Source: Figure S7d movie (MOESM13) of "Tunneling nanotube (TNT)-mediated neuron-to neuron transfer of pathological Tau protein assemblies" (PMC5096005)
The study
The authors add Tau protein fibrils to cultured mouse neuronal CAD cells and rat embryonic cortical neurons, and study tunneling nanotubes (TNTs), thin actin-containing bridges that connect separate cells, and their relation to Tau.

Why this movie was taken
It is one of two movies with the same caption showing live rat primary cortical neurons. Neurons carried GFP-actin (lentivirus); 48 h after infection they were given 1 µM human Tau fibrils labelled with ATTO 568 for 6 h, then rinsed. One focal plane, spinning disk confocal, 63× oil lens. The legend gives actin as red and Tau fibrils as green (pseudo-colours), but the file may instead keep the native colours (GFP-actin green, fibrils red), so the colour assignment is unsure. Single panel; 31 frames; no clock or scale bar visible. A related figure panel used 6 s intervals for 51 min; whether this applies here is unsure.

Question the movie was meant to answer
Where are the labelled Tau fibrils relative to neurons and any thin bridges between them, and does their position change over time?

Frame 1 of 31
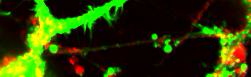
Two rat cortical neurons face each other across a gap spanned by a thin, nearly straight process, and the experiment asks whether Tau fibrils taken up by neurons lie on or in such a bridge and move along it. Actin filaments support neuronal cell bodies, dendrites and filopodia; in TNTs described in other cells, they form the core of a bridge that can carry cargo between cells.

GFP-actin is the signal that fills the left neuron's body, its thick process and the fine spikes along it, because filopodia are actin-rich; the other signal, in clumps, is Tau fibrils. That reverses the legend's colours, but the authors' Tau movie of this same field shows the same clumps and leaves out the actin-rich spikes, so the assignment is well supported.

After the 6 h exposure, fibrils overlap the left cell body heavily, which fits uptake, although one focal plane cannot exclude fibrils stuck to the surface. The right cell holds a large fibril cluster among rounded actin-positive bodies, perhaps blebs from a stressed cell, and sends an actin-rich arm to meet the bridge. The bridge itself is weakly labelled in both channels, with Tau-positive patches near its left end and round actin-rich bodies beside its middle. It could be a TNT or a thin neurite; shape alone cannot decide, and one frame cannot show transport.

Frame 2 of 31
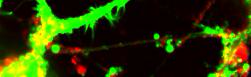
The large Tau deposits stay put, but weak Tau signal on and near the bridge already changes. The Tau-positive patches near its left end, the round actin-rich bodies beside its middle and the large fibril cluster in the right cell all shift together by the same small amount, as stage drift would produce, and keep their places relative to one another. The bridge stays intact and nearly straight between the two neurons.

A compact Tau spot brightens on the right neuron's side of the mid-bridge bodies. Its supply cannot be traced, so fibrils passing through and fibrils coming into focus are equally likely. Tau signal also strengthens faintly in the right neuron's actin-rich arm, close to where it meets the bridge.

The stability of the big cluster would suit fibrils held in a large compartment or aggregate, or stuck to the surface. Filopodia on the left neuron's thick process change slightly in outline, perhaps through actin turnover at their tips, though the difference is too small to count as growth or retraction.

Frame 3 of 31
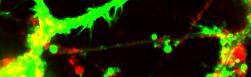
The right neuron's actin-rich arm now holds a faint Tau spot close to where it meets the bridge, slightly nearer the bridge than the Tau signal in the previous frame. The step is small and the spot weak, so it is only a candidate for moving cargo. The brighter spot beside the mid-bridge bodies has gone, so it was a brief appearance there. The Tau patches at the bridge's left end and the large cluster in the right cell keep their spacing and nearly all their brightness, and weak actin-positive spots along the bridge persist without a clear shift of their own.

In the right cell, the cluster and the small body positive for both labels keep their arrangement, which still suits fibrils held in a compartment or stuck to the surface.

The left neuron's filopodia change more: one beneath its thick process swings over to lie obliquely to the shaft and looks slightly longer. Actin turnover and motor-driven bending at its base probably cause this.

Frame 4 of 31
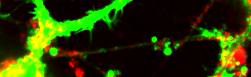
Filopodia on the left neuron keep remodelling, and the faint Tau spot from the right neuron's arm now lies at the arm's tip, where it meets the bridge. Its small successive steps all lead toward the left neuron, which makes directed movement more likely than a fixed spot changing brightness, although it is still weak.

On the left neuron, one filopodium beneath the thick process, which stood out obliquely in the previous frame, now lies almost flat along the shaft and looks shorter. Its neighbour still projects away from the process. Stage drift would carry both together, so this is movement of an individual filopodium. Myosin pulling at the base, or retrograde actin flow with partial retraction, probably drives the folding; tilting out of the focal plane could also make the filopodium look shorter.

The Tau patches at the left end of the bridge keep their distance from the adjacent round actin-rich body, and the faint actin-positive spots along the bridge also stay in place.

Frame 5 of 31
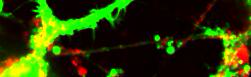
The faint Tau spot appears to have passed from the right neuron's arm onto the bridge, lying a little closer to the left neuron than before while the fixed Tau deposits keep their places. Four successive frames now place it progressively nearer the mid-bridge bodies, so cargo moving from the right neuron toward the left one is a reasonable reading, though in one focal plane the spot could be inside the process or on its surface.

The left neuron's protrusions change little. The filopodium hanging straight beneath the thick process keeps its length, and farther out, spikes still enclose the small gap they already surrounded in earlier frames. The folded filopodium is no longer distinct from the shaft, which suits withdrawal or lying flat against it.

The Tau patches near the bridge's left end, those just below it and the large cluster in the right cell move only with the whole-field drift. The doubly labelled body stays against the cluster's lower edge, and the bridge remains intact.

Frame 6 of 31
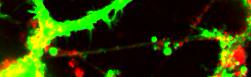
Tau brightens strongly on the bridge just to the right neuron's side of the round actin-rich bodies: a compact spot stands out there, with a smaller one right behind it. The smaller, trailing spot lies on the line followed by the cargo that left the right neuron's arm, and it has moved on again toward the left neuron. The brighter spot lies where Tau flashed briefly in the second frame, so it could be cargo that has run ahead, a place where fibrils gather, or material coming into focus.

The Tau patches at the left end and the right cell's large cluster, with its doubly labelled body, still follow only the shared drift. On the left neuron, the filopodium hanging beneath the thick process keeps its length and brightness, and the spikes farther out still enclose their gap, so this part of its cytoskeleton is briefly quiet while Tau moves on the bridge.

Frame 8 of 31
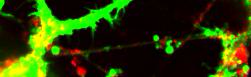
Tau cargo moves in among the mid-bridge actin-rich bodies, on its way from the right neuron toward the left one. The spot weakens beside the bodies in the intervening frame, then stands out as a compact spot between them, so over these two frames it advances by nearly a tenth of the bridge's length. The order of positions continues the steps from the right neuron's arm, which favours transport over unrelated spots passing through focus, although the spot's identity is inferred from that order. The Tau patches near the bridge's left end keep their places once drift is removed.

Actin moves the other way: a swelling on the left half of the bridge becomes brighter and more compact and starts to slide toward the right neuron. Local actin assembly, or a packet carried along the process, would explain it.

The left neuron's protrusions change faster. On the side of its body facing away from the bridge, a filopodium reaches outward as a longer, straight spike, then curves down toward the nearby Tau patch without visibly touching it. Actin assembly at the tip probably extended it, with bending or retrograde flow curving it afterward; tilting into focus could exaggerate the lengthening.

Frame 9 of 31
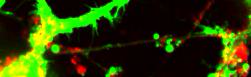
The Tau spot creeps a little farther toward the left neuron among the mid-bridge bodies, a much smaller step than before. Slowing at a crowded or widened place on the process is the simplest reading. The Tau patch at the bridge's left end holds the same distance from its neighbouring round actin-rich body, and the right cell's cluster is unchanged.

The bright actin swelling on the left half of the bridge keeps its brightness and slides on toward the right neuron, so actin and Tau are now moving in opposite directions along the same process. That argues against drift or a focus change as the cause of either, and shows the bridge to be an active structure.

The left neuron goes on remodelling its actin protrusions. The long filopodium that pointed straight away from the middle of the thick process now looks fainter, and beside it a shaft bends toward the distal end. Closer to the cell body, faint thin spikes show beneath the process where the edge was nearly smooth. Actin assembly and disassembly at different sites would probably produce this, though thin filopodia tilting through the single focal plane could look similar.

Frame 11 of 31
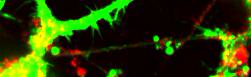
The left neuron is extending or exposing several filopodia at once, while the Tau spot has almost stopped on the bridge. Near the cell body, the faint spike beneath the thick process becomes a distinct, straight filopodium over two successive frames. Farther out, a bundled protrusion opens into two thin filopodia that splay apart, and spikes also stand out on the opposite edge. Actin assembly at the tips, with the shafts separating and pivoting at their bases, probably explains this. The steady progression favours growth near the cell body, though tilting into focus may contribute.

On the bridge, the actin packet keeps sliding toward the right neuron while stretching out and losing brightness, and a smaller actin spot ahead of it also shifts that way. In other young neurons, actin waves travel along neurites from the cell body toward the tip [PMC4805541]; this packet resembles such a wave in direction if the bridge belongs to the left neuron, which is not known. The Tau spot lies beside the largest mid-bridge body, after a last short step toward the left neuron. The Tau patches at the left end, those beneath it and the right cell's cluster hold their places.

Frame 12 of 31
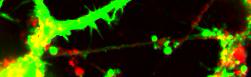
The left neuron's filopodia keep separating while the Tau spot rests among the mid-bridge bodies. The two thin filopodia that had splayed apart on the thick process now stand at a wider angle, the distal one swinging toward the process's far end. This is more than the shared drift can explain and suggests pivoting at the bases, probably through actin turnover and myosin pulling.

On the bridge, the actin packet reaches slightly farther toward the right neuron as it fades into the shaft; since leaving the fixed swelling on the left half it has crossed a little under a tenth of the bridge. Dispersal of the actin, or disassembly at its rear, would explain this.

The Tau spot does not move from its place beside the largest body, which suits cargo pausing or caught at an obstacle. Tau also lines the thin process that meets the bridge near the right neuron and leads away from it, without a punctum to follow. That junction leaves open whether the bridge is a simple cell-to-cell TNT or part of a branching or crossing neurite. The right cell's Tau cluster and its doubly labelled neighbour keep their arrangement.

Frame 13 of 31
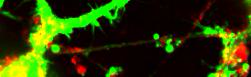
The left neuron's actin protrusions change again, while the Tau spot among the mid-bridge bodies stays paused. The two thin filopodia that had swung apart on the thick process now look shorter and fainter, so the widening has not continued. Actin disassembly or retrograde flow may be withdrawing them, though such thin tips could also have tilted out of the focal plane. Nearer the cell body, the rounded lobe beside the straight filopodium fills in and becomes evenly actin-rich, without its edge moving outward; local actin assembly or a focus change could do this. The filopodium keeps its length and angle, so the response is local to each protrusion.

The two Tau spots at the bridge's left end now merge into one stretch, but as a group they keep their distance from the adjacent actin-rich body. The actin packet on the bridge has faded to a weak, drawn-out stretch. The right cell's cluster stays put.

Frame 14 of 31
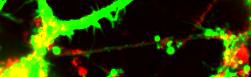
The left neuron keeps reshaping individual actin protrusions, while the Tau spot remains held among the mid-bridge bodies for at least its fourth frame. Near the cell body, the straight filopodium looks shorter and broader at its base, its exposed shaft less distinct from the adjoining lobe. It may be partly withdrawing or being absorbed into the lobe as actin flows back, though a slight tilt would also hide its shaft. Farther out, the thin filopodium hanging beneath the thick process remains and its faint outer part bends slightly, while spikes on the opposite edge change angle and the gap they enclose narrows.

Two areas of Tau overlap within the base of this thick process keep their places apart from the shared drift, showing no sign of cargo heading outward. The Tau stretch at the bridge's left end and the right cell's cluster also stay put. A long halt followed by no return toward the right neuron fits cargo that is pausing or snagged, rather than diffusing freely.

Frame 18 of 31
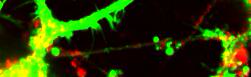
The Tau spot leaves the mid-bridge bodies and moves along the bridge toward the left neuron. It first reappears just beyond the bodies on the left neuron's side, then farther along as an elongated brightening, having covered about a fifth of the bridge over four frames. It is faint in the middle of this run, and the authors' Tau recording of the same field fills that gap with intermediate positions in order. Release from an obstacle followed by motor-driven or flow-driven movement would explain the pause and restart; no motor is labelled here.

Tau at the bridge's left end does not advance, and the fibrils overlapping the left neuron and the right cell's cluster hold their places. A small actin-positive spot on the bridge stays nearly still while Tau approaches it.

The left neuron also probes toward the bridge. Beneath the middle of its thick process, two fine, curved filopodia hang into the gap, and the proximal one can now be followed faintly down to the bridge. In one plane it may touch the bridge or only cross it. Farther out, the spikes that enclosed a gap close in on it and lean toward the process's distal end, while the lobe near the cell body keeps only a short, tapering tip.

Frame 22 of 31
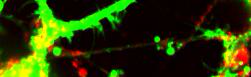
The Tau spot travels on toward the left neuron, crossing the part of the bridge marked by the small actin-positive spot. It is clear as a brightening on the left neuron's side of the mid-bridge bodies, then appears closer to the left neuron, past the actin spot; in the last two frames it is too faint to place with certainty. If those faint positions are right, it has covered about a third of the bridge in four frames, faster than before its pause. The actin spot does not move with it, so the cargo is not simply carried by sliding bridge actin.

The left neuron partly takes back one of its two long probes. Of the two fine filopodia beneath the middle of its thick process, the distal one keeps its long, faint shaft at first, then shows only a short remnant. Disassembly or retrograde flow may be drawing actin toward the base, though the shaft could also have tilted out of focus. The proximal filopodium remains long and faint, still reaching down to the bridge in this plane. Near the cell body, the lobe's tip lengthens modestly into a spike, suggesting that its withdrawal was not final. The Tau patch at the bridge's left end and the right cell's cluster hold their places.

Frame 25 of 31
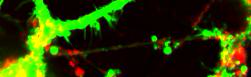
The Tau spot reappears close to the left end of the bridge and runs into the Tau patch beside the left neuron. It stands out just outside the patch's right-hand edge, then as extra brightness within the patch that shifts toward the cell body. Fibrils that left the right neuron's arm have therefore probably crossed almost the whole bridge, if the faint stretch before this is the same cargo. Once inside the patch the spot can no longer be separated well from the fibrils already there. The patch as a whole does not move, and neither does the right cell's cluster.

The left neuron sends out new actin probes toward the bridge. Beneath the thick process, between the lobe and the faint proximal filopodium, small actin-rich points first mark the edge, then a straight filopodium stands out and is still there in the next frame. The lobe's short spike also lengthens into a thin, pointed shaft angled toward the bridge's left end, without visibly reaching it. This sequence favours actin assembly at the tips over a chance tilt into focus, though one plane cannot exclude tilting. None of these protrusions carries a distinct Tau spot, so their growth is not visibly coupled to the Tau arriving on the bridge.

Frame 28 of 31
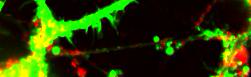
The Tau that arrived along the bridge now merges into the streak beside the left neuron, its extra brightness edging only slightly closer to the cell body. Within such a bright deposit the position is uncertain, and entry into the cell body is not seen. Arrival could end in capture by the fibrils already there, or the spot may simply pause.

The left neuron works its actin probes around another Tau deposit beside its cell body. On the side facing away from the bridge, a filopodium with a bright, knob-like tip stands out, then curves toward the Tau patch until its tip lies against or over the patch's upper edge. Base bending or actin flow probably drives this; contact could help capture fibrils, but one plane cannot separate touching from overlap, and the patch is not visibly pulled in.

Beneath the thick process, the straight filopodium drops to a tapered stub within a single frame, so either it collapses quickly or its shaft tilts out of focus. Farther out, another protrusion lengthens into a thin shaft, which favours growth. The mid-bridge bodies and the right cell's cluster follow only the shared drift.

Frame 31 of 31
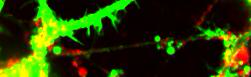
The left neuron ends the movie still sweeping and extending actin probes, while Tau on the bridge shows no further clear step. The filopodium on the lobe near its cell body lengthens and swings frame by frame toward the distal end of the thick process, closing its angle to the bridge from about 60° to about 40°, so it still points at the bridge. Its tip comes near the Tau stretch but does not visibly join it. Actin assembly at the tip plus pivoting at the base probably drives this. The next filopodium, which had shrunk to a stub, straightens and regrows modestly, and a fine spike appears on the opposite edge. The fine, faint filopodium that hung to the bridge can again be traced down to it.

The knob-tipped filopodium stays near the Tau patch by the cell body without visibly displacing it. The big Tau deposits at the bridge's left end, among the mid-bridge bodies and in the right cell follow only the back-and-forth shift of the whole field. Across the movie, one faint Tau spot moved from the right neuron's arm along the bridge to the deposit beside the left neuron; its entry into the left cell body is not shown.

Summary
One faint Tau spot travels along the bridge from the right neuron to the Tau deposit beside the left neuron, while the large Tau deposits stay fixed and the left neuron remodels its filopodia. GFP-actin is assigned against the legend's colours, supported by the authors' Tau movie of this same field. With no clock, times are frame numbers.

The Tau spot appears in the right neuron's actin-rich arm (frames 2–4), passes onto the bridge (5–6), enters the mid-bridge actin-rich bodies (8–9) and stays there almost still (10–14). It then moves on (15–20), is barely visible (21–22), reappears near the bridge's left end (23) and merges with the Tau patch there (24–28). In frames 7–12 an actin packet on the left half of the bridge slides the opposite way and fades.

On the left neuron's thick process, one filopodium folds flat (frames 3–4), a straight one emerges near the cell body and others splay apart (9–12), and the first shortens into a lobe by frame 18. Fine probes then hang down, one traceable to the bridge. In frames 22–31 the lobe sends out a long filopodium that swings toward the distal end but still points at the bridge. Actin turnover with pivoting at the bases probably drives this, though tilting through one focal plane contributes.

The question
On location, Tau overlaps the left cell body, forms patches at the bridge's left end and just below it, lies along the bridge and among the mid-bridge bodies, and forms a large cluster in the right cell. One plane cannot show whether it is inside or merely against these structures.

On movement, yes for one small spot: it crosses nearly the whole bridge, always toward the left neuron, with a pause midway. It is faint in this movie, especially in frames 15–17 and 21–22, but the same ordered path appears in the authors' Tau recordings of this field, where they traced it. Treating it as one cargo is still an inference. The main deposits keep their spacing from frame 1 to 31. Uptake by the left cell body is not shown, and the bridge is not proven to be a TNT.

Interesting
1. The Tau spot halts among the mid-bridge bodies for about five frames and then moves faster. The bodies could mark an obstacle or a place where cargo is held. Confidence is high for the pause, low for its cause. Faster imaging with a membrane marker and labelled endosomes or lysosomes would test it.

2. Actin and Tau move in opposite directions on the same process, and Tau takes the larger steps. In young neurons, actin waves run from the cell body toward neurite tips at 2–3 µm/min, far slower than vesicles on microtubules [PMC4805541]. The bridge could therefore be a neurite of the left neuron, whereas TNTs are described as actin-lined and free of microtubules, with actin–myosin transport [PMC9336677]. Its weak GFP-actin and its junction with a Tau-positive process also leave a neurite possible. Confidence is moderate for the movement, low for identity. Tubulin and neurite-marker staining, z-stacks showing whether it touches the substrate, and drugs against microtubules or myosin would help decide.

3. A knob-tipped filopodium curves to lie against or over a Tau patch beside the left cell body (around frame 28). Filopodia might help capture extracellular fibrils. Confidence is low, because contact is unresolved and the patch does not move. Three-dimensional imaging and quenching of extracellular fluorescence would test it.

4. The lobe near the left cell body protrudes, shortens and protrudes again (frames 11, 18, 31). It could be a lasting site of actin nucleation. Confidence is moderate; z-stacks with a membrane marker, and Arp2/3 or formin inhibition, would test it.

